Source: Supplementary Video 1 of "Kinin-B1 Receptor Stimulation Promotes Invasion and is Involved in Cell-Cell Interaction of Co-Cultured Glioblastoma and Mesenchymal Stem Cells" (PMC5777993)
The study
The authors grow human glioblastoma cell lines (U87, U373) together with human mesenchymal stem cells (MSC) from bone marrow or adipose tissue, as flat monolayers or spheroids, and test how the cells affect one another and what the kinin B1 receptor does in this.

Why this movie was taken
It appears to be the live time-lapse of a direct monolayer co-culture. The caption gives no details; from the colours, these are most likely U87 cells expressing dsRed (red, filling the cell) and bone-marrow MSC pre-loaded with the membrane dye DiO (green). Blue looks like a nuclear stain, but the text does not name it. No drug treatment is indicated. Widefield fluorescence, single merged panel. The methods say cells were co-cultured for 48 h, then imaged every 7 min for 5 h; this file has 30 frames, so its exact interval is unsure. No clock or scale bar is seen in the frames supplied.

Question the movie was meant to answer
How do individual glioblastoma cells and MSC behave when they share a dish, and do they interact directly?

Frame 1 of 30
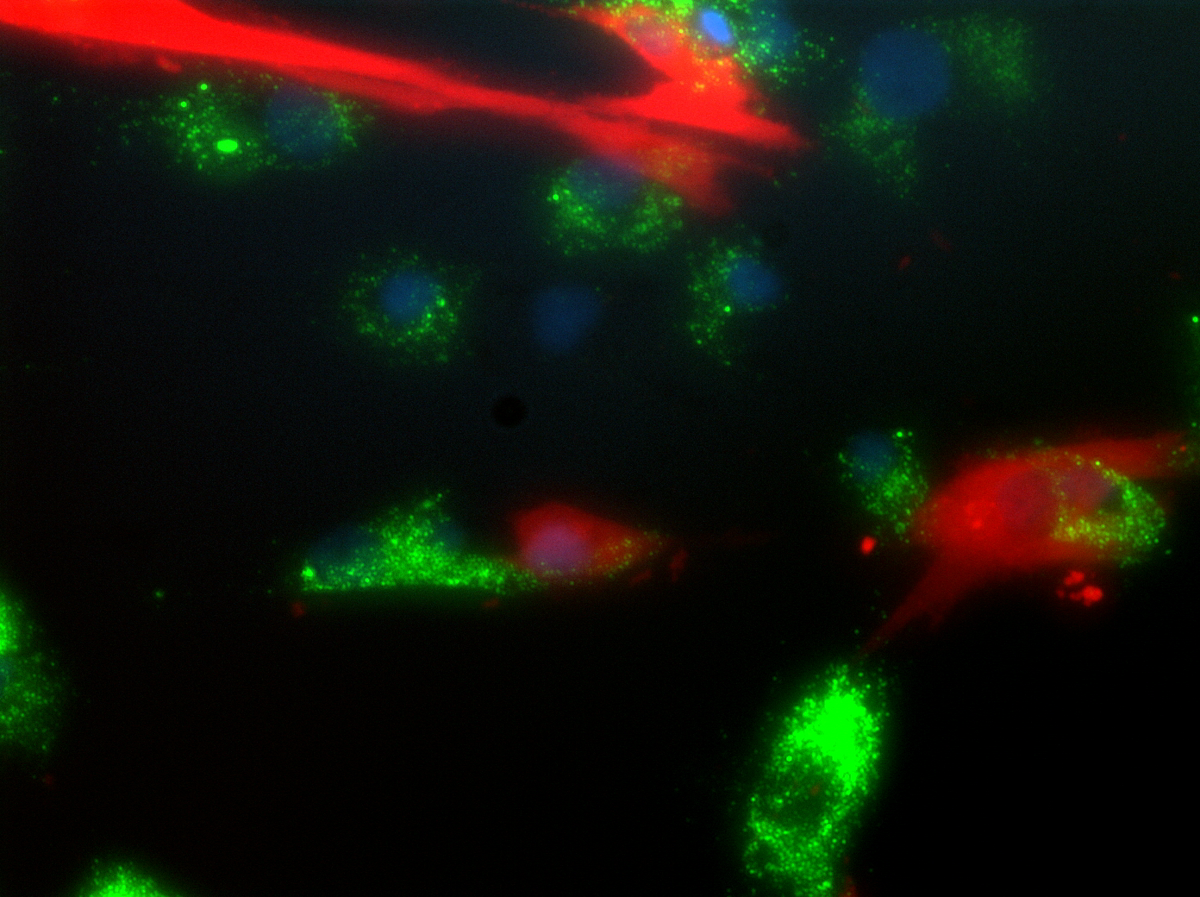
This is a two-population co-culture in which glioblastoma cells, most likely U87, share a dish with bone-marrow mesenchymal stem cells (MSC). DsRed fills the tumour cells' cytoplasm, so it shows their whole shape. DiO enters the MSC's lipid membranes and, over days of membrane turnover, is typically carried by endocytosis into endosomes and lysosomes. MSC are known from other work to exchange signals with tumour cells through secreted factors, vesicles, direct contacts and sometimes fusion; the movie can test the direct, physical part.

After about two days together, the DiO already sits mostly in puncta clustered around nuclei, consistent with internalised dye. Its amount varies widely between cells, perhaps through uneven loading, dilution by division or secondary uptake, and one central nucleus has neither label around it, so DiO alone does not securely identify every MSC. The tumour cells range from long, stretched processes to a small, compact body, and several already touch or overlap DiO-bearing cells. The compact tumour cell abuts an elongated DiO-rich body and has puncta along its opposite side. That DiO-rich body has a large and a much smaller nucleus on either side of its dye, so it may be two apposed cells or one binucleate cell. The larger tumour cell to the right overlaps a DiO-rich region and appears to contain two nuclei, side by side. That could mean overlap, dye transfer, engulfment or fusion; a single widefield image cannot separate these. One small, very bright nucleus beside the upper tumour cell looks condensed, perhaps a dying cell already present.

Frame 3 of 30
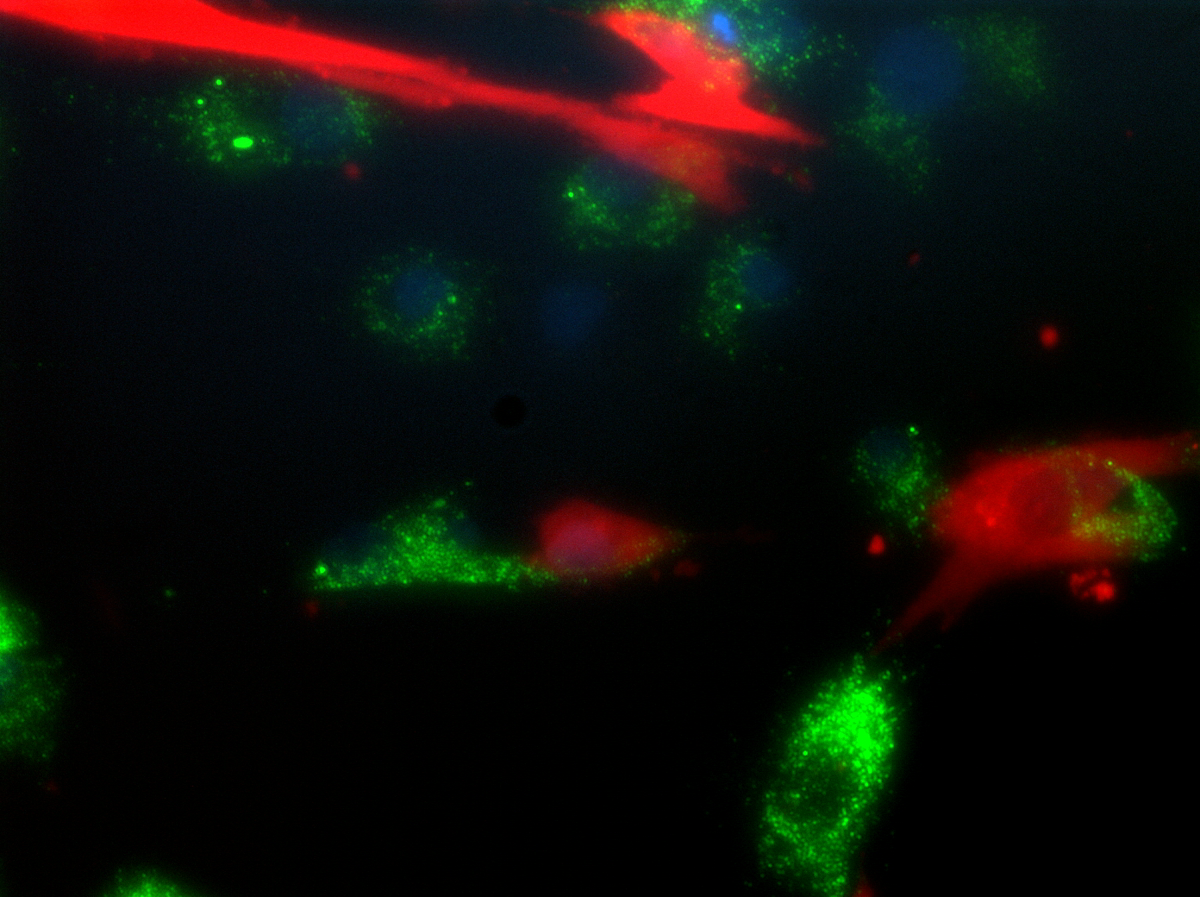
The contacts between tumour cells and DiO-bearing cells hold over this short interval, so they are more than momentary collisions. The compact glioblastoma cell may be starting to move: measured against its neighbours, which shift together as the field drifts, its body edges slightly away from the DiO-rich cell, toward the side where it already has a thin process. That would fit actomyosin pulling the body along an anchored process, but the step is small. DiO puncta stay with this cell, weakly favouring uptake or close attachment over chance overlap.

The larger tumour cell keeps its shape, its DiO-rich overlap and its spike reaching the bright DiO-positive cell below, with no visible engulfment or merging. DsRed-bearing fragments come and go between cells, suggesting loose debris or large vesicles released by tumour cells; none is seen entering a cell. DiO falls in every cell alike, most likely by bleaching. The nuclear signal dips and then partly recovers, and does so in all cells together, which points to a focus or illumination change, not to loss of dye or a change in the nuclei.

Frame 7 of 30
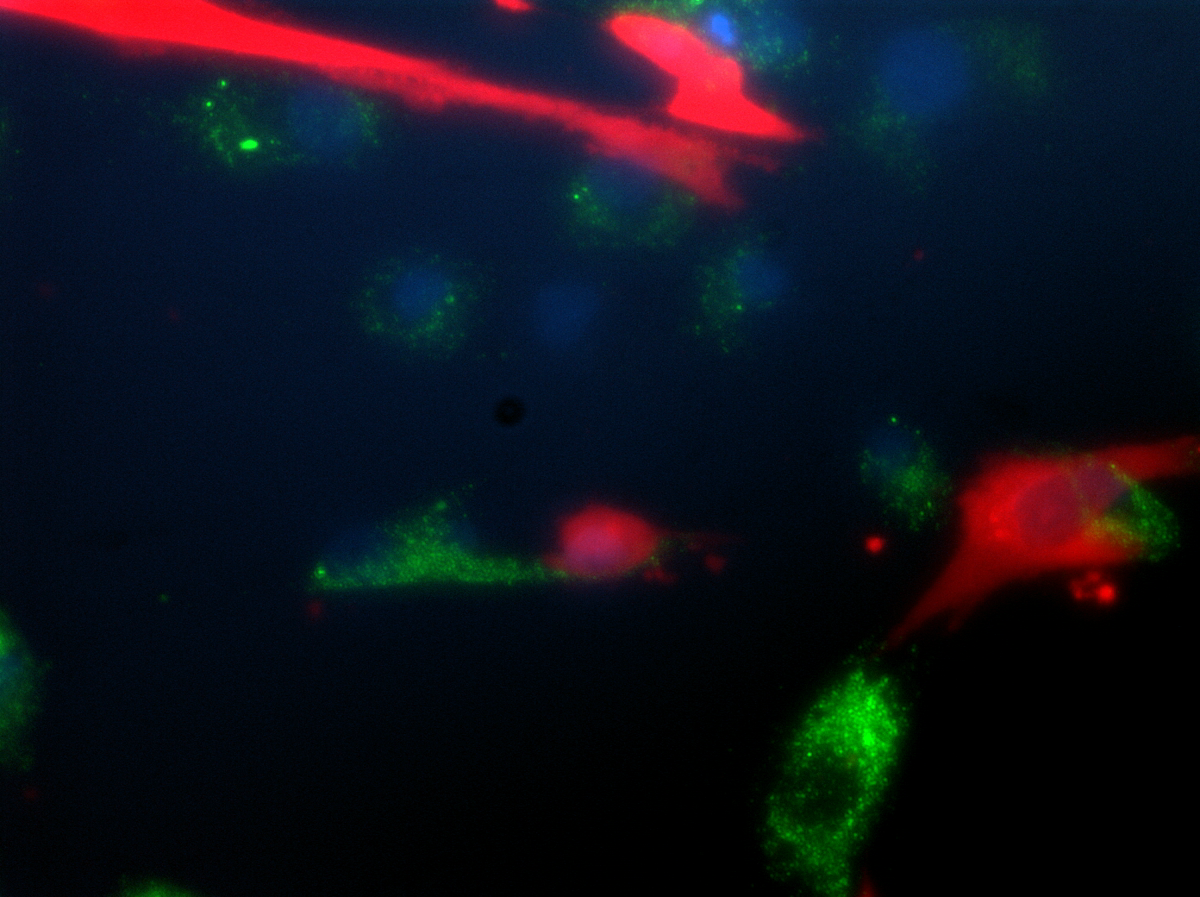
The compact glioblastoma cell is now clearly drawing in its body and moving off the elongated DiO-rich cell. Its rear edge pulls forward, its tapered front shortens, and it rounds up while the DiO-rich cell stays put. Cortical actomyosin contraction with release of rear adhesions is a likely cause. Its nucleus is already some 10–20% smaller in area, although most neighbouring nuclei keep their size; early mitotic rounding is possible, but no chromosomes are resolved. The cells still touch through the DiO-rich cell's thin tail, and a few puncta remain on the tumour cell's far side.

The upper tumour cell also draws in. Its broad foot, which lay against the neighbouring tumour process, peels away and opens a widening gap, so tumour–tumour contact is loosening too. The larger tumour cell withdraws one margin from the small DiO-bearing cell beside it, opening a narrow gap, but keeps its spike at the bright cell below. So contacts are being remodelled one by one. A line of DiO puncta runs between its two nuclei, as it has from the start, making an overlapping DiO-bearing cell more likely than a binucleate tumour cell, though fusion remains possible.

DiO keeps fading, whereas the nuclear signal rises with the background.

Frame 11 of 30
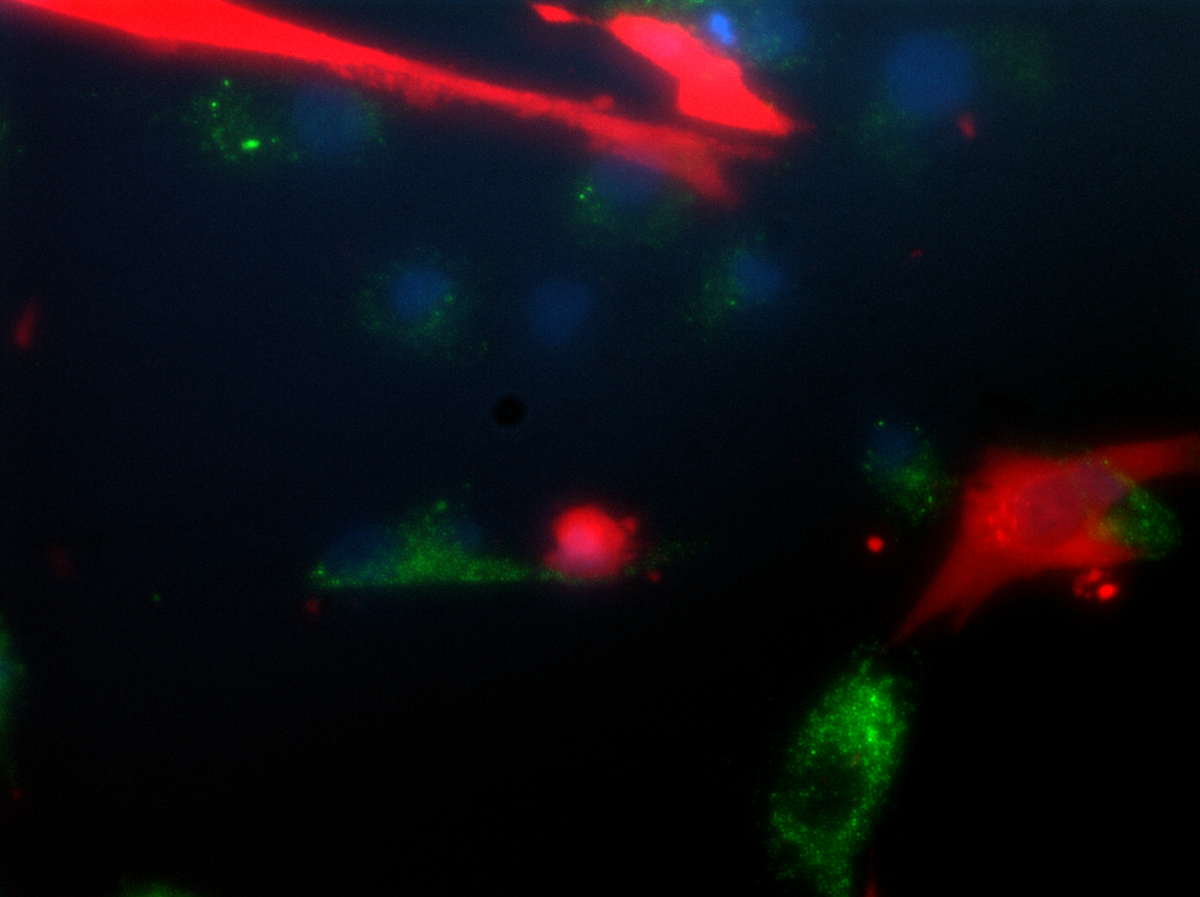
The compact glioblastoma cell is finishing its rounding rather than migrating away, so my earlier reading of it moving off its neighbour needs correcting. Its far edge pulls back toward the DiO-rich cell, its process is gone, and small bleb-like bulges appear at that margin. DsRed brightens because the cell becomes more compact and probably thicker: its total DsRed stays nearly constant. Its nucleus compacts as well, losing about a fifth of its area and brightening more than its neighbours' nuclei. Cortical contraction with loss of adhesions explains the rounding. Mitotic entry, detachment or early apoptosis all remain possible, since the shrinking nucleus shows neither resolved chromosomes nor fragmentation.

As the body retracts, the DiO puncta on its far side stay behind, outside the cell and in line with the neighbour's tail. They more likely lie in a DiO-bearing cell's process passing beneath it, or in left-behind membrane, which weakens the case for uptake.

The upper tumour cell loses a contact with another tumour cell. A last DsRed-filled bridge to the long tumour process beside it breaks between frames 9 and 10, and the stump shrinks back into that process, so the bridge was under tension. On its other side, a swelling joined to the upper cell by a thin thread moves closer in each frame as the thread shortens; most likely this is the cell's own process being reeled in. The larger tumour cell keeps its spike and DiO-rich overlap, without visible fusion.

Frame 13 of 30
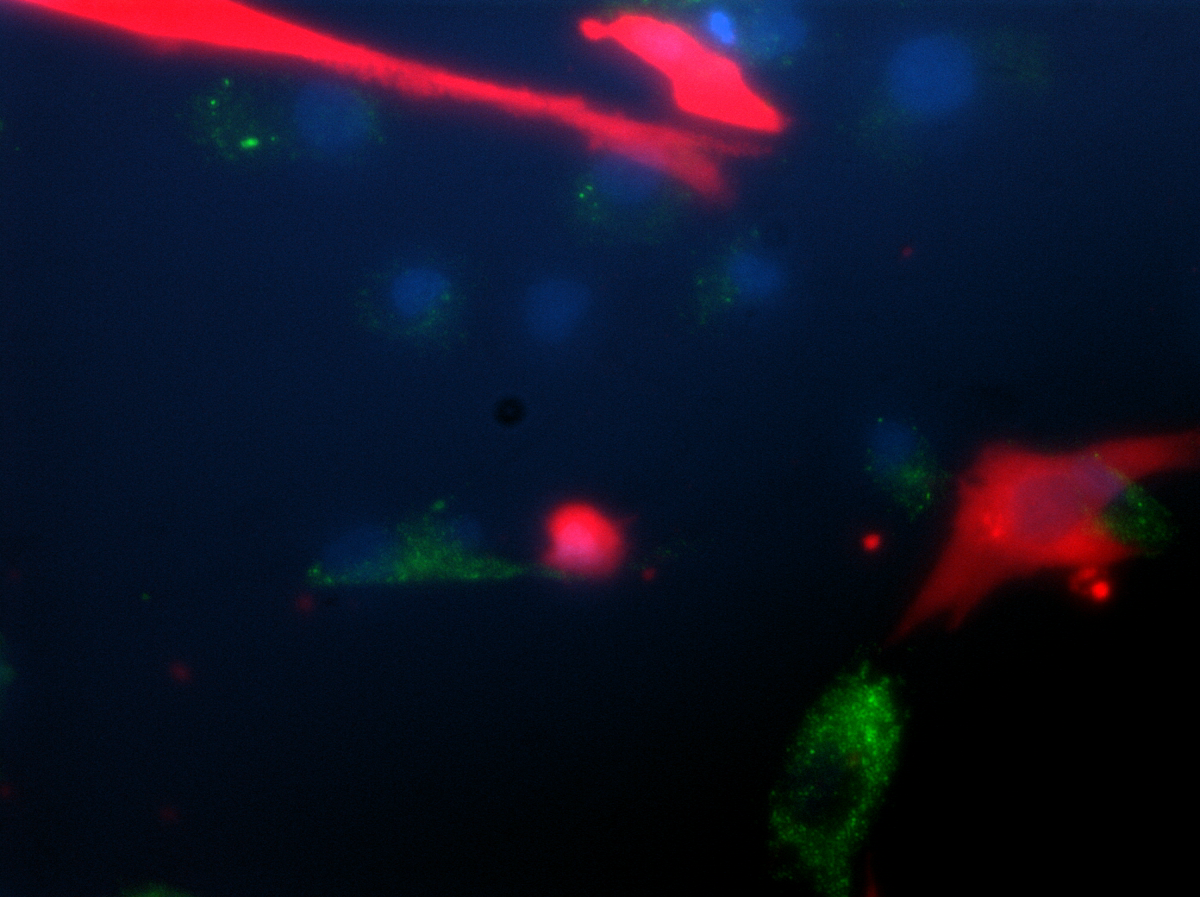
The tumour cells are pulling in their edges, while the DiO-bearing cells largely hold position. The upper glioblastoma cell finishes reeling in its slender process, and the last step is much the fastest: the swollen tip ends up as a blunt knob on the body, and the thin tail beyond it is gone. That recoil suggests a tense, contractile process losing its far anchorage. The long tumour process beside it narrows, and its fringed margin smooths.

The compact cell loses most of its bulges and becomes a smoother, bright, rounded body, still beside the DiO-rich cell's tail. Blebs that resorb rather than multiply fit cortical tension settling after rounding, and mildly disfavour ongoing apoptotic fragmentation. Its nucleus goes on shrinking and brightening, which fits compaction, but mitotic entry remains unproven without visible chromosomes.

The larger tumour cell keeps its spike, with no visible fusion or bulk dye transfer. Only the edge of the lobe lying over the DiO-rich region starts to draw back slightly, so its contacts outlast its neighbours' retractions.

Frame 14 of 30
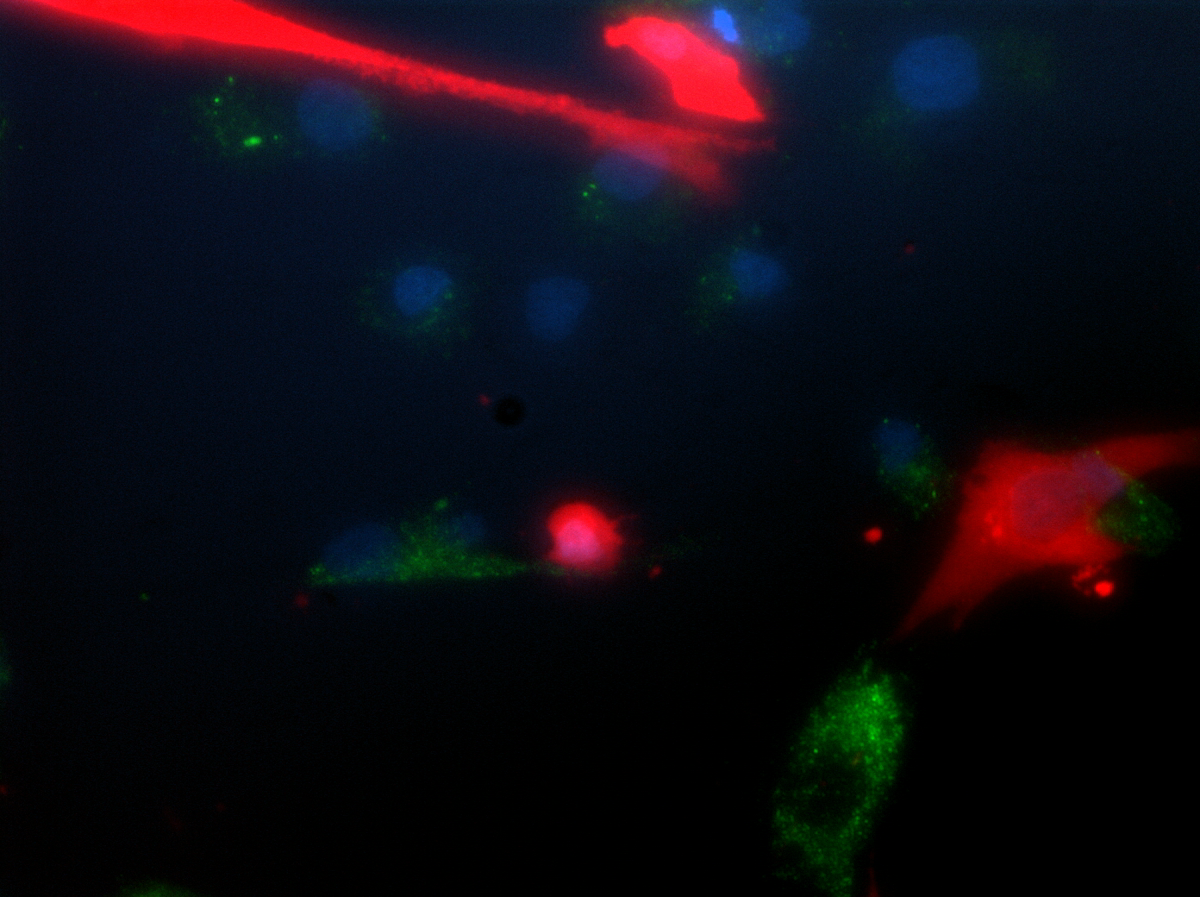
The upper glioblastoma cell keeps contracting, now from both ends: the knob left by its retracted process is drawn further into the body, and the opposite tip pulls back, exposing more of the neighbouring tumour process. Shortening toward the nucleus from two sides suggests cell-wide actomyosin tension with adhesions giving way, rather than directed crawling. The cell still has an angular outline, so it has not rounded up.

The compact tumour cell stays rounded beside the DiO-rich cell's tail, and thin, branching filaments run outward from its far margin. Fainter strands were there in the preceding frames, and sharper focus now shows them better, so these are most likely retraction fibres still holding old attachment points rather than renewed blebs. Its nucleus is small, bright and mottled, but no chromosomes are resolved and its fate remains open.

The larger tumour cell is stable and keeps its DiO-rich overlap. Its spike ends close to the bright cell's outlying DiO puncta, but no continuous bridge is resolved, so "close apposition" is safer than the direct contact I described. A faint DsRed-like spot persists within that DiO-bearing cell, possibly ingested tumour material, overlying debris or autofluorescence.

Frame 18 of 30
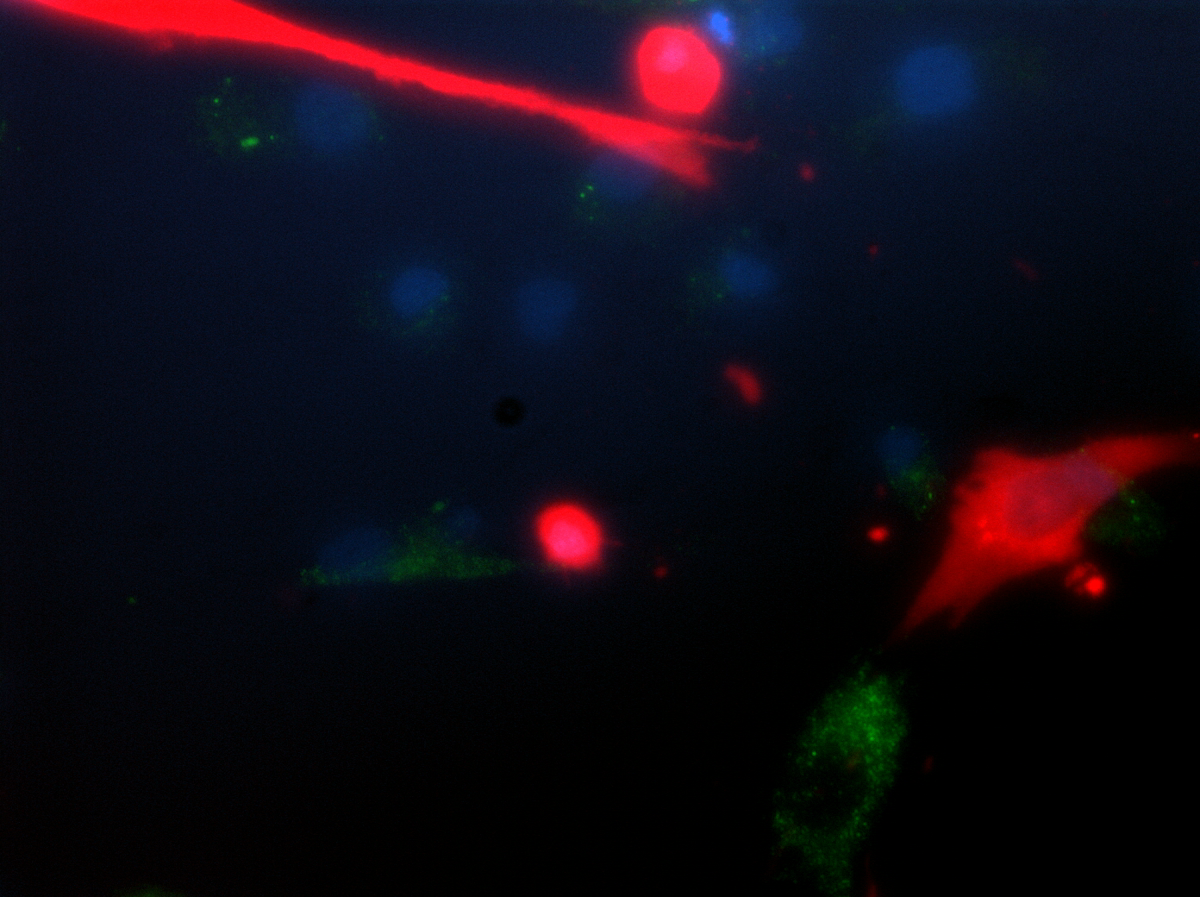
The upper glioblastoma cell completes its rounding, so the shortening seen earlier was the start of a whole-cell shape change. Its knob and pointed tip are absorbed first, then its corners smooth, leaving a nearly spherical body. Its nucleus compacts in the same frames, losing about a third of its area and brightening. Stepwise release of adhesions under cortical tension would produce this sequence, and an outline free of large bulges argues against active apoptotic blebbing. Two tumour cells have now rounded one after the other, each with a shrinking nucleus. Mitotic entry is plausible, but neither shows resolved chromosomes or division, so stress-related detachment, including light damage, remains possible.

The compact cell becomes smoother but keeps a few thin, straight fibres, as retraction fibres would. It stays beside the DiO-rich cell's tail.

The larger tumour cell stays spread and keeps its spike, but it withdraws the lobe that lay over the DiO-rich region. Most of that region now lies outside the tumour cell's outline, and its DiO stays where it was. The dye therefore belongs to a separate cell that the tumour cell had overlapped; only the two nuclei still lie within one outline. A DsRed-bearing fragment appears suddenly in open space, most likely drifting debris; its source cannot be traced.

